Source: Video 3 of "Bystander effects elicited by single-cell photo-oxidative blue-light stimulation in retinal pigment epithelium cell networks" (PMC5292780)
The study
The authors grow ARPE-19 cells (an immortalized human retinal pigment epithelium line) as connected monolayers, aim a blue laser spot at the mitochondria of a single cell, and film that cell and its neighbours, with or without drugs that block gap junctions.

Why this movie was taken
It belongs to the calcium and mitochondria experiments. Green is Fluo8, a calcium dye, brighter when calcium rises. Magenta is TMRM, a dye held in mitochondria according to their membrane potential; overlap of the two looks white. Single panel, spinning disk confocal, live cells, 60x lens. The standard stimulus is a 488 nm spot (0.32 µm, 20 ms flashes, 1 Hz, 10% laser power). Which condition this file shows is unsure: the text cites Video 3 as the unstimulated control (0% laser), but its video numbering is inconsistent, and it may be a stimulated culture with or without the gap junction blocker 18-beta-glycyrrhetinic acid. Frame interval and scale are not given.

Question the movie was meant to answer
Under this condition, do calcium and mitochondrial membrane potential change over time, and if so in which cells and where within them?

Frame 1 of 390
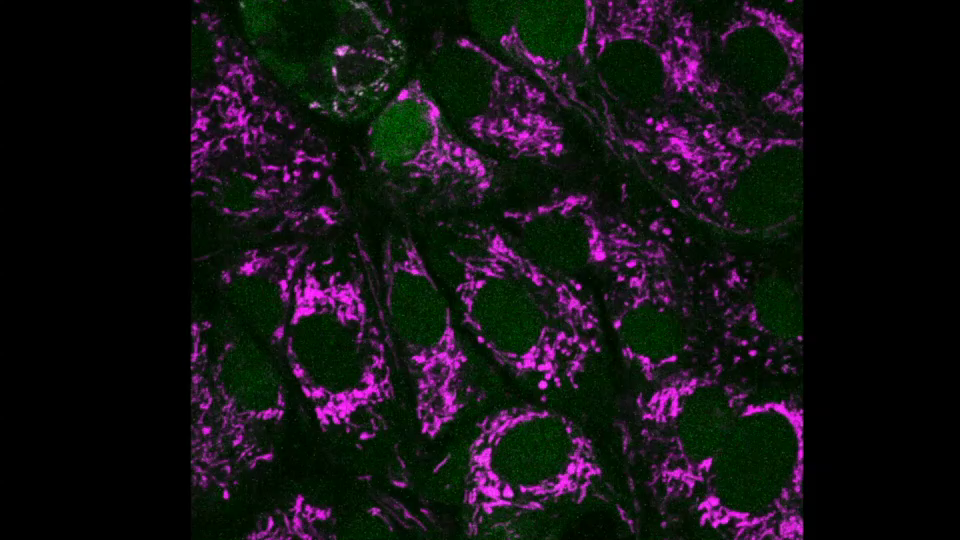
These ARPE-19 cells form a connected epithelium, and most are at calcium rest with energized mitochondria. Respiration pumps protons out of the mitochondrial matrix, and the resulting negative potential (classically around -150 to -180 mV) concentrates TMRM. Almost every cell therefore shows brightly loaded mitochondria, packed around the nucleus and extending as thin tubules into the periphery. Pumps in the plasma membrane and ER normally keep cytosolic calcium near 100 nM, consistent with the low Fluo8 signal. The nuclei stand out as smooth ovals, probably because they are organelle-free volumes filled with dye, with calcium equilibrating through the nuclear pores.

The cells are not uniform. One small cell has a clearly brighter Fluo8 nucleus, and its large neighbour has Fluo8 overlapping with sparse, fragmented mitochondria. That could mean raised matrix calcium and partial depolarization in a stressed cell, but uneven loading or dye trapped in organelles would look similar. Elsewhere, some cells mix tubules with short, rounded mitochondria, so fragmentation here does not imply lost potential.

The experiment asks whether calcium and potential hold steady, or whether laser injury to one cell's mitochondria disturbs them there and, through gap junctions passing ions and small messengers, in neighbours. No laser response can be judged from this frame.

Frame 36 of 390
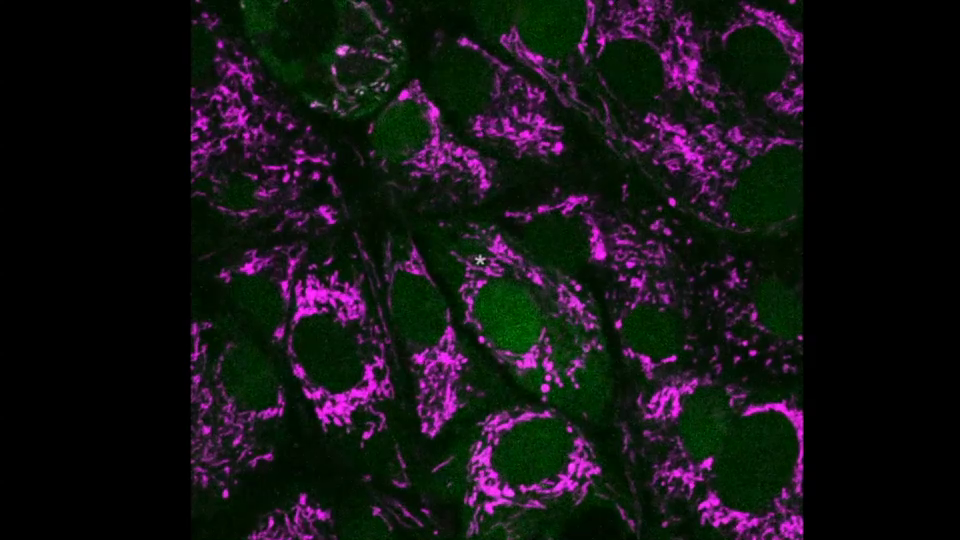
The cell marked by the asterisk, probably the laser target, releases calcium into its cytosol while one group of its mitochondria depolarizes. Its Fluo8 stays at rest until about frame 30, then nearly doubles in the nucleus by frame 36 and spreads to the cell's far edge. Such an abrupt, cell-wide rise suggests regenerative release, probably from ER IP3 receptors, with calcium entering the nucleus through its pores. Light-generated oxidants, calcium leaving mitochondria or entry across the plasma membrane could also contribute.

Mitochondria on the side of the nucleus away from the mark begin to dim in TMRM no later than the calcium rise and lose about 40% by frame 36. The rest of the network and the neighbours keep theirs, so focus or bleaching is unlikely. This local loss therefore accompanies the calcium release and could be its source, but the order is too close to call. It also means the mark may not sit exactly on the most injured mitochondria.

Two cells toward that far end begin slow, small nuclear rises from about frame 26; the other adjacent cells stay at rest, so no intercellular wave is visible. The small cell that began with a bright nucleus dimmed by frame 13, which favours a fading calcium transient over uneven loading. Since unmarked cells fluctuate too, the marked cell's rise suggests stimulation but does not prove it.

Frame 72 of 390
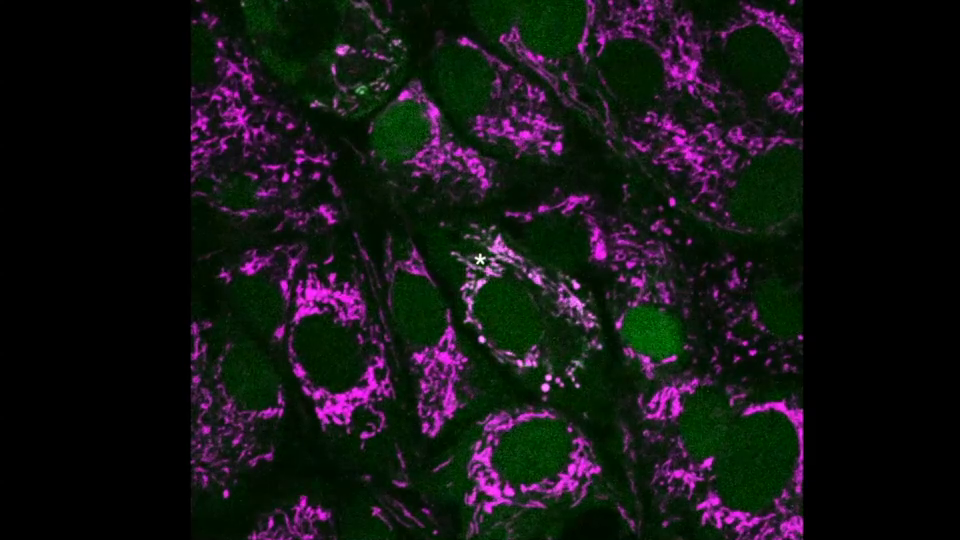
The marked cell clears calcium from its cytosol, while its mitochondria split into a group that loses potential and a group that takes up calcium. Nuclear and cytosolic Fluo8 peaks around frames 42-46 and fades most of the way to rest by frame 72, probably as ER and plasma-membrane pumps outpace release. The mitochondria just beyond the nucleus, away from the mark, lose nearly all their TMRM by about frame 48 and never become bright in Fluo8. That fits uptake through the uniporter needing the potential they have lost.

The mitochondria that keep TMRM then gain Fluo8 from about frames 60-66, first on the side away from the mark, and across most of the remaining network by frame 72. The late onset, during cytosolic decline, suggests local ER-mitochondria transfer or slowed calcium efflux; oxidized flavins or less quenching by TMRM could also add signal.

One neighbour, on the side away from the mark, raises nuclear calcium sharply between frames 66 and 72, with its mitochondria still energized. The cell beneath the marked cell's far end instead climbs slowly. Gap-junctional IP3 or released ATP could explain both, but a single sharp responder could also be firing spontaneously.

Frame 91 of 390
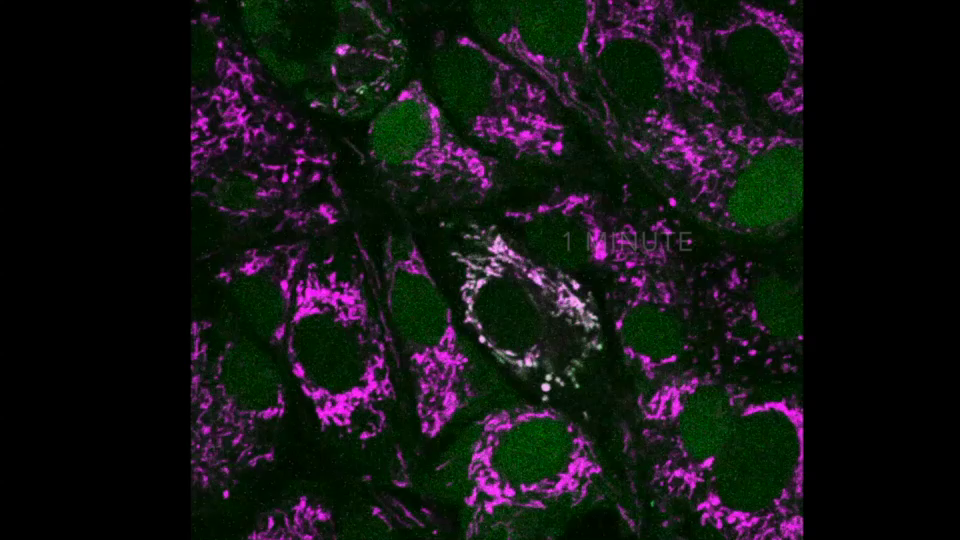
The marked cell now separates its two calcium pools. Fluo8 in its nucleus falls below its own starting level, while its energized mitochondria keep gaining Fluo8 until nearly the whole remaining network overlaps TMRM. The matrix is probably retaining calcium, taking it in faster than sodium- or proton-coupled exchangers return it. Nuclear signal below rest may mean that Fluo8 itself is leaving the cell, so it no longer proves low calcium. Mitochondria still holding TMRM keep the driving force for uptake, but those at the end far from the mark go on losing it. No neighbour develops this mitochondrial signal, so it remains confined to the marked cell.

Neighbours instead show nuclear transients. The one that rose earlier peaks around frames 72-78 and is close to rest by frame 91. The small, initially bright cell surges by frame 78 above its starting level, then falls by about a quarter. A more distant cell starts from about frame 78 and roughly doubles by frame 90. This order could reflect a messenger relay, but two cells touching the marked cell stay quiet and the small cell was active from the start, so spontaneous firing remains plausible.

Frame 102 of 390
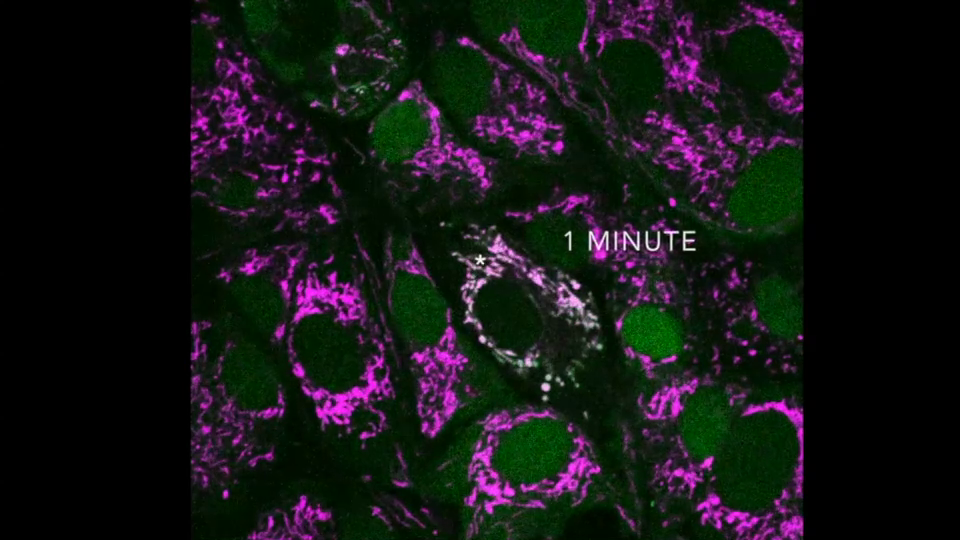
The neighbour that fired at frames 66-78 fires again. Its nuclear Fluo8 had dropped almost to rest by about frame 91, then rises sharply from frame 95 to 102, to the height of its first peak. The second rise follows the first by about 28 frames, so the cell is producing repeated transients. In many cells IP3 receptors behave this way, releasing calcium regeneratively, inactivating, then reopening while IP3 stays available. Its short mitochondria keep their TMRM, so the release occurs without visible depolarization.

A small cell farther along the same side rises by about 30% to a peak near frame 98, and another beyond it rises modestly. The more distant cell that rose earlier is already fading. The calcium activity is therefore a series of separate, staggered transients rather than a continuous wavefront. Slow messenger spread to cells with different thresholds could produce this, as could spontaneous firing; a repeat in a cell next to the marked one favours a lasting stimulus only modestly.

The marked cell changes little. Its nucleus stays very dim while most mitochondria retain both Fluo8 and TMRM, suggesting that matrix calcium is near a plateau, and the far end continues to lose potential.

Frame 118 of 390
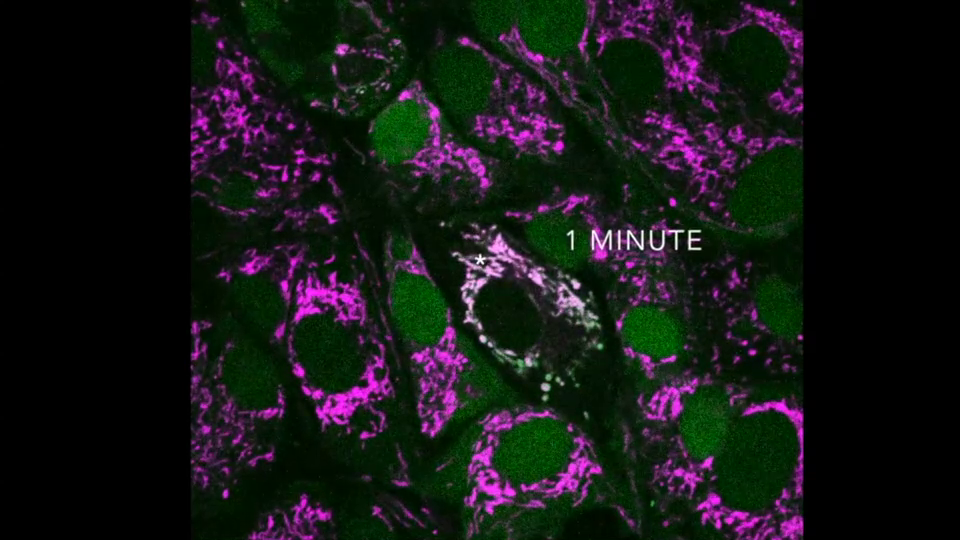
Several neighbours now hold moderately raised calcium together. Two cells flanking the marked cell on the mark side, plus the small, initially bright cell beyond them, brighten gradually in nuclear Fluo8 from about frame 102-107 to 118. Their slow climb contrasts with the sharp second spike of the neighbour that fired at frame 100, which has dimmed only slightly. It probably reflects weak IP3 receptor activation or slow calcium entry rather than one explosive release. The distant cell falls most of the way to rest and another nearby nucleus stays dark, so a global brightness change is unlikely. Clustering of responders around the marked cell favours a shared messenger, through gap junctions or extracellular ATP, though spontaneous activity remains possible.

In the marked cell the mitochondria diverge further. Those beside the mark and along the near side of the nucleus brighten in TMRM by about 10-15% over this interval, alongside Fluo8, while rounded ones at the far end keep losing it. Neighbouring mitochondria do not brighten. The survivors may be taking up dye freed by failing mitochondria or hyperpolarizing; if TMRM is loaded densely enough to quench, early depolarization would also look like this.

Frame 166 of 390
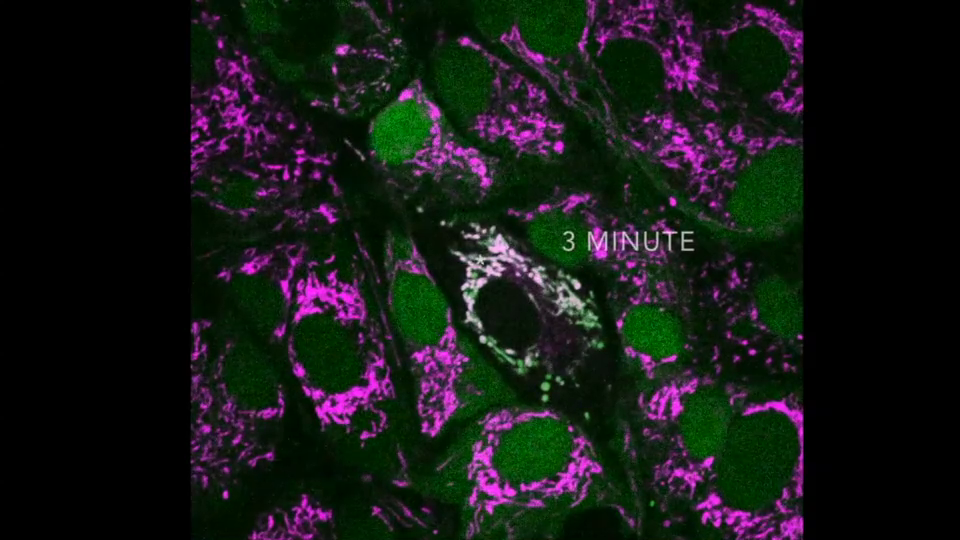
The marked cell is losing mitochondrial potential in more of its network while its matrix Fluo8 stays high. The rounded mitochondria at its far end shift from mixed signal to mostly Fluo8, and the rest look shorter and more beaded. Those beside the mark reach their brightest TMRM around frames 124-134 and then begin to dim, so even they have turned toward failure. A faint TMRM haze grows in the cytosol beside the nucleus, probably dye escaping from depolarizing mitochondria. Overloaded matrix and oxidants could be opening the permeability transition pore, although a sustained opening would usually release calcium too; brief openings or impaired respiration would fit as well.

Neighbours keep signalling without mitochondrial damage, and some oscillate. The distant cell peaks again near frame 133, drops, and is up once more by frame 166. The small, initially bright cell spikes near frame 147, falls, and spikes again by 166. A previously quiet cell, one cell away from the marked one, rises around frames 134-150 and fades. The narrow flanking cell peaks near frame 131 and partly recovers. Repeated, unsynchronized spikes fit IP3-driven oscillators in each cell better than one passing wave, and depolarization does not visibly spread.

The caption now reads 3 minutes, but the interval from the 1-minute caption is too uncertain to time these steps.

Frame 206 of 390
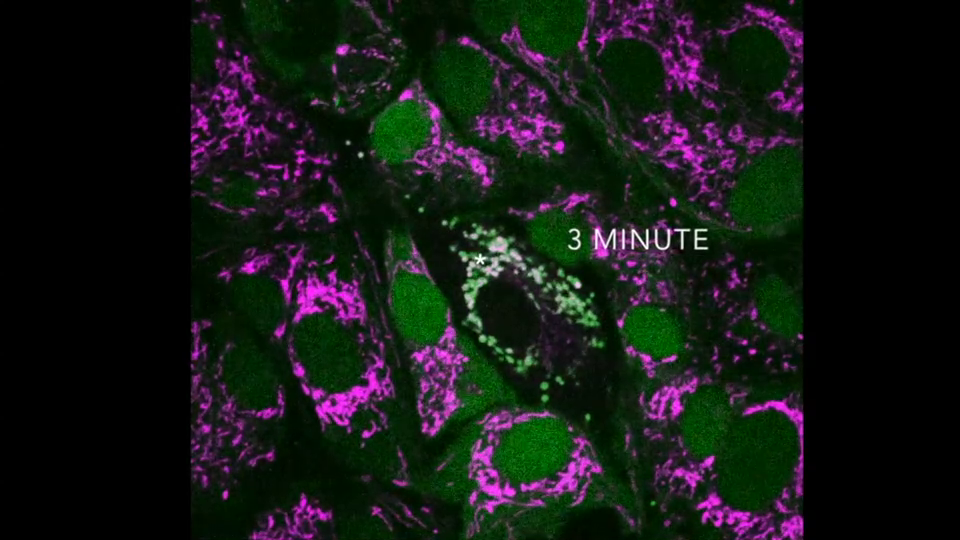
The marked cell's mitochondria are breaking down as a network, and depolarization now affects those next to the mark. Short tubules and chains become separate, rounded bodies, most clearly between frames 173 and 186. Their mixed signal then shifts toward Fluo8 as TMRM declines through frame 206. A slender mitochondrion beyond the narrow end of the cell, probably in a process of the same cell, also rounds up, so the change seems cell-wide rather than confined to the mark. Falling potential can trigger OMA1 cleavage of the fusion protein OPA1 and favour Drp1 fission, but osmotic swelling of the matrix would also round mitochondria.

The Fluo8 stays in these bodies, arguing against a prolonged, wide-open permeability pore, though dye trapped in the matrix and less quenching by TMRM could help sustain it. Some TMRM remains, so potential is not fully lost.

Neighbours keep their tubules and TMRM, which argues against general bleaching. The small, initially bright cell ends a sharp spike near frame 170 and falls to a raised plateau, and the distant cell's third rise also fades. The narrow flanking cell and the cell beneath the marked cell's far end instead climb slowly, so sustained elevation is building in the two cells that border the injured one.

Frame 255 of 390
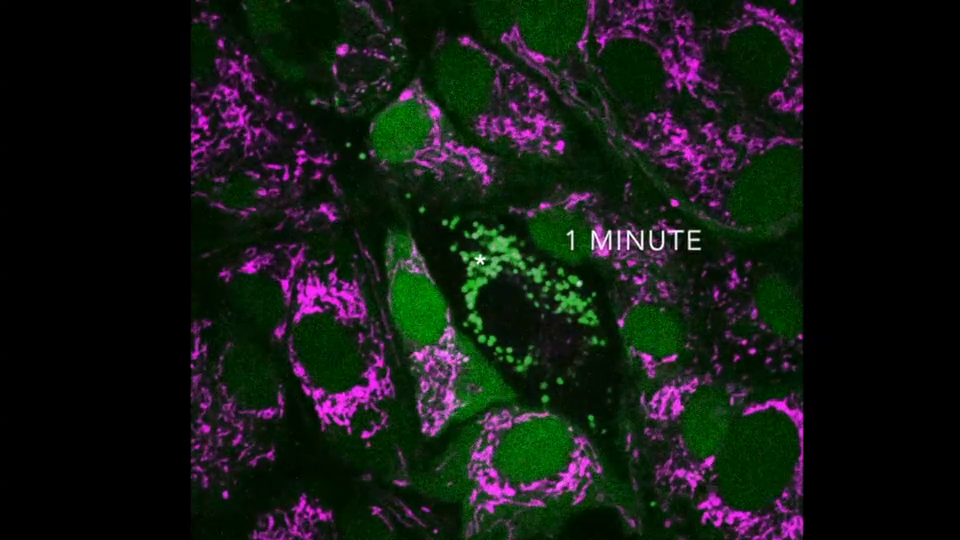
The marked cell's mitochondria lose most of their remaining potential. TMRM fades progressively from the rounded bodies, including those beside the mark, halving again by frame 255 to roughly a third of its peak, and Fluo8 now dominates. The cytosolic TMRM haze also thins. Dye released from the matrix is probably leaving the cell, which a falling plasma-membrane potential would favour. The persisting Fluo8 no longer requires continuing calcium uptake: calcium, possibly as phosphate complexes, or the dye itself may be trapped in the matrix.

The narrow neighbour flanking the marked cell continues its slow climb in nuclear and cytosolic calcium. Its mitochondria gain Fluo8 along their tubules, clearly by frames 247-255, yet keep their network and TMRM, which fits uniporter uptake while potential persists. The cell beneath the marked cell also gains some Fluo8 in mitochondria along the edge facing the injury. Mitochondrial calcium gain is thus no longer limited to the marked cell. Contact favours gap-junctional or paracrine signalling. The next cell outward fires a second brief transient, peaking near frame 222 and over by about 245, with its mitochondria energized.

The caption changes to "1 minute" while the same cells continue without resetting, so the wording is probably a labelling error.

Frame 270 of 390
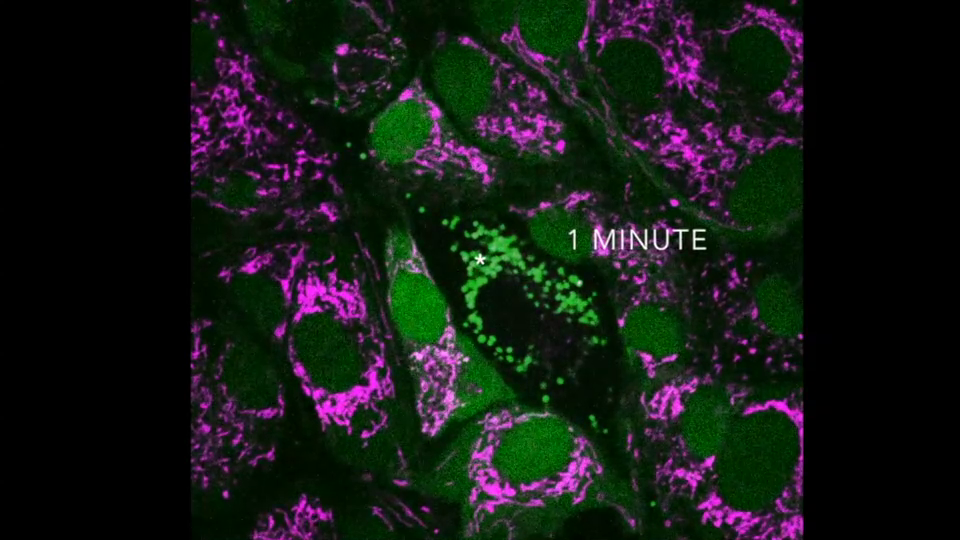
The marked cell keeps losing potential and shows no sign of recovery. Its rounded mitochondria carry strong Fluo8 while their TMRM drops by about a further quarter near the mark, and nothing suggests that they are repolarizing or releasing their contents.

The nucleus and cytosol of this cell are darker than those of resting neighbours, so Fluo8 has probably been lost, by leak, export or bleaching, leaving cytosolic calcium unreadable. Fluo8 staying in the rounded bodies suggests dye trapped behind the inner membrane, with calcium still present.

The narrow flanking neighbour keeps its nuclear and cytosolic calcium raised and its mitochondria loaded with both dyes. Sustained calcium therefore has not depolarized it so far. In the cell beneath the marked cell, a mitochondrial tubule along the edge facing the injury gains Fluo8 and begins to lose TMRM, while the rest of that cell's network stays energized. Local calcium overload or oxidants near the border could explain this, though one tubule is little evidence. No other cell starts a clear new transient.

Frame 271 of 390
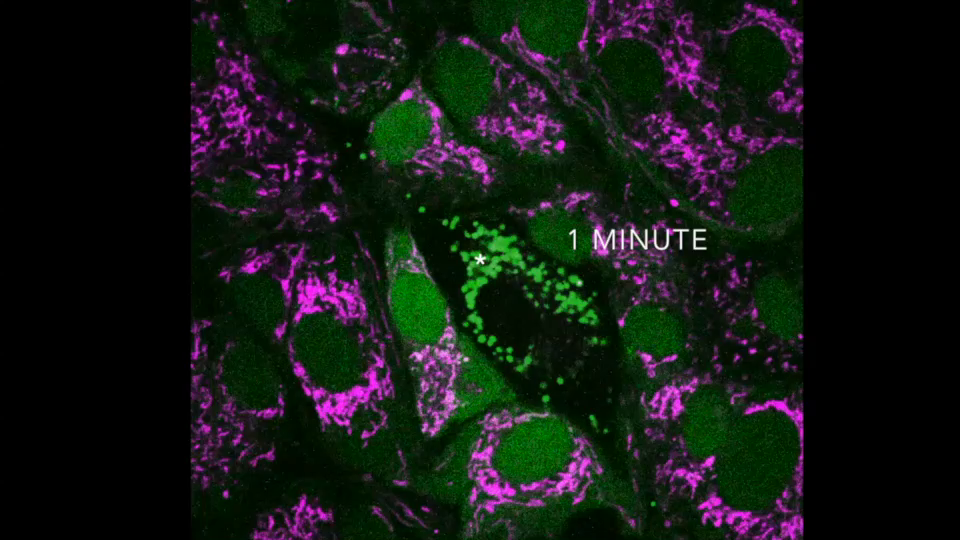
The system does not visibly change in this single-frame step. The marked cell's mitochondria remain rounded, Fluo8-positive and nearly without TMRM, so they neither regain potential nor release their trapped dye. The narrow flanking neighbour keeps raised nuclear and cytosolic calcium, while its mitochondria hold both dyes in a connected network. No other cell starts a transient.

The contrast at the border between these two cells shows that the damage still respects cell boundaries. Isolated Fluo8-only bodies beyond the marked cell's narrow end probably lie in a thin process of that cell, since nearby neighbours' mitochondria retain TMRM. Gap junctions, if open here, could pass calcium and IP3 but not mitochondria. A neighbour could therefore share a signal and still keep its own respiration and potential. One frame is too short to tell whether the neighbour's calcium load is stable or will eventually depolarize it.

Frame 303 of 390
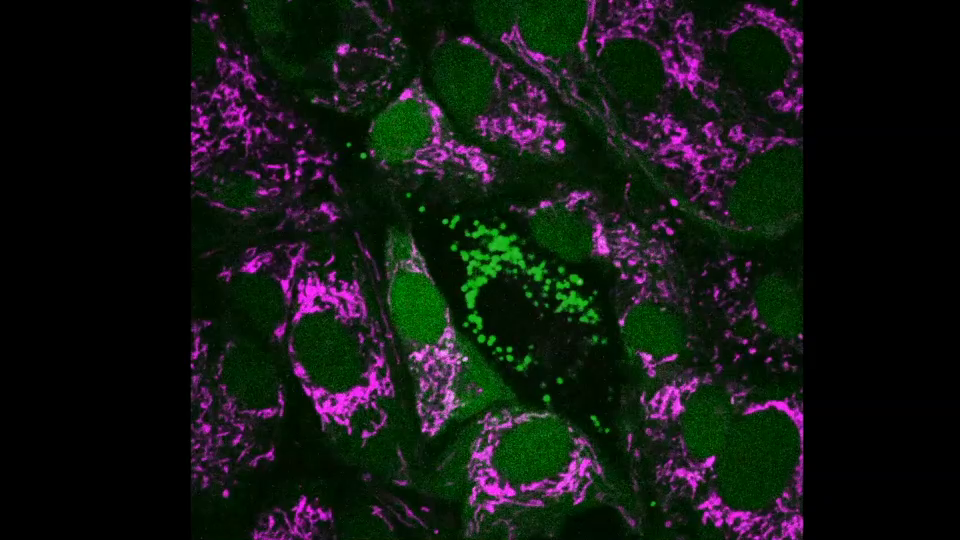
The marked cell's mitochondria lose nearly all their last TMRM, while neighbours carrying raised calcium begin to come down. In the marked cell, the rounded bodies keep Fluo8 and their positions, but TMRM near the mark halves again by frame 303, and none repolarizes. Their continued retention of Fluo8 still argues against inner-membrane rupture, but says little about present matrix calcium, since dye may simply be trapped.

The narrow neighbour starts to recover: its nuclear Fluo8 falls by about a tenth, while its mitochondria keep their TMRM and remain loaded with Fluo8. Nuclear Fluo8 also falls in the cell beneath the marked cell and in the cell on the other flank, so the decline is shared by cells that had been elevated. Pumps outpacing a fading stimulus would produce this. In the cell beneath, the tubule facing the injury stays Fluo8-loaded and dimmer in TMRM than it was earlier. No other cell starts a transient.

The asterisk and caption fade near frame 297 without a physiological change, so their disappearance alone cannot date the end of stimulation.

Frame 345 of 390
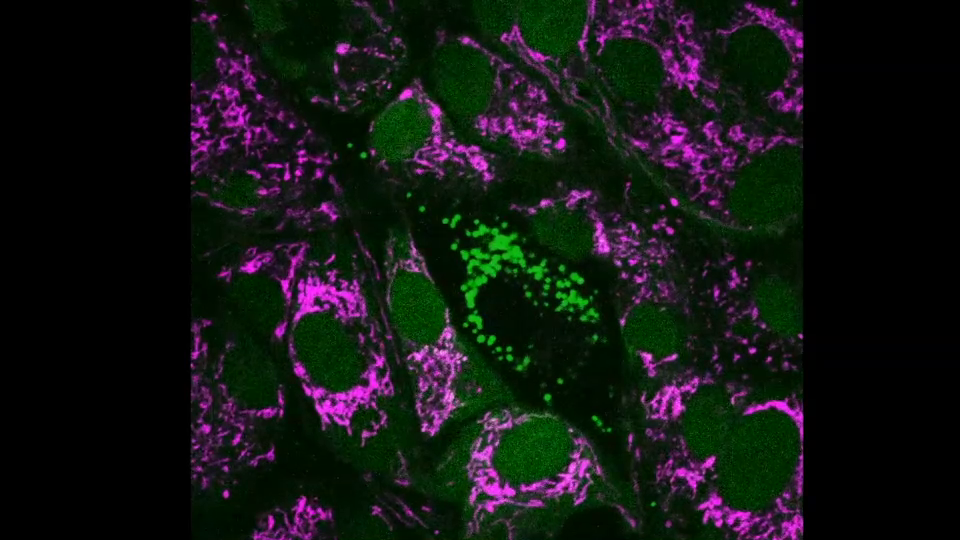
The narrow neighbour clears its cytosolic calcium while its mitochondria lag, and the marked cell does not recover. The neighbour's nuclear and cytosolic Fluo8 fades by about a third from frame 303 to 345. Its mitochondria dim too, but they stand out from the cytosol as much as before and keep their TMRM and connected network. Pumps in the ER and plasma membrane are probably clearing the cytosol, while the matrix gives up its calcium slowly or holds trapped dye. The load has so far been tolerated without visible collapse of potential in this cell.

Three other cells fire, at about frames 316-326. The cell just outward of the narrow one produces its third transient, and a more distant cell and one further outward produce their first clear ones. The cell beneath the marked cell rises briefly and falls back. Transients in cells far from the injury, after the marked cell has lost its potential, show that some of this monolayer's activity may be spontaneous. They also argue against general dye loss as the reason the narrow cell dims.

In the cell beneath, the tubule facing the injury loses more TMRM while keeping Fluo8, and the rest of its network holds. The marked cell's rounded bodies still hold Fluo8 without TMRM.

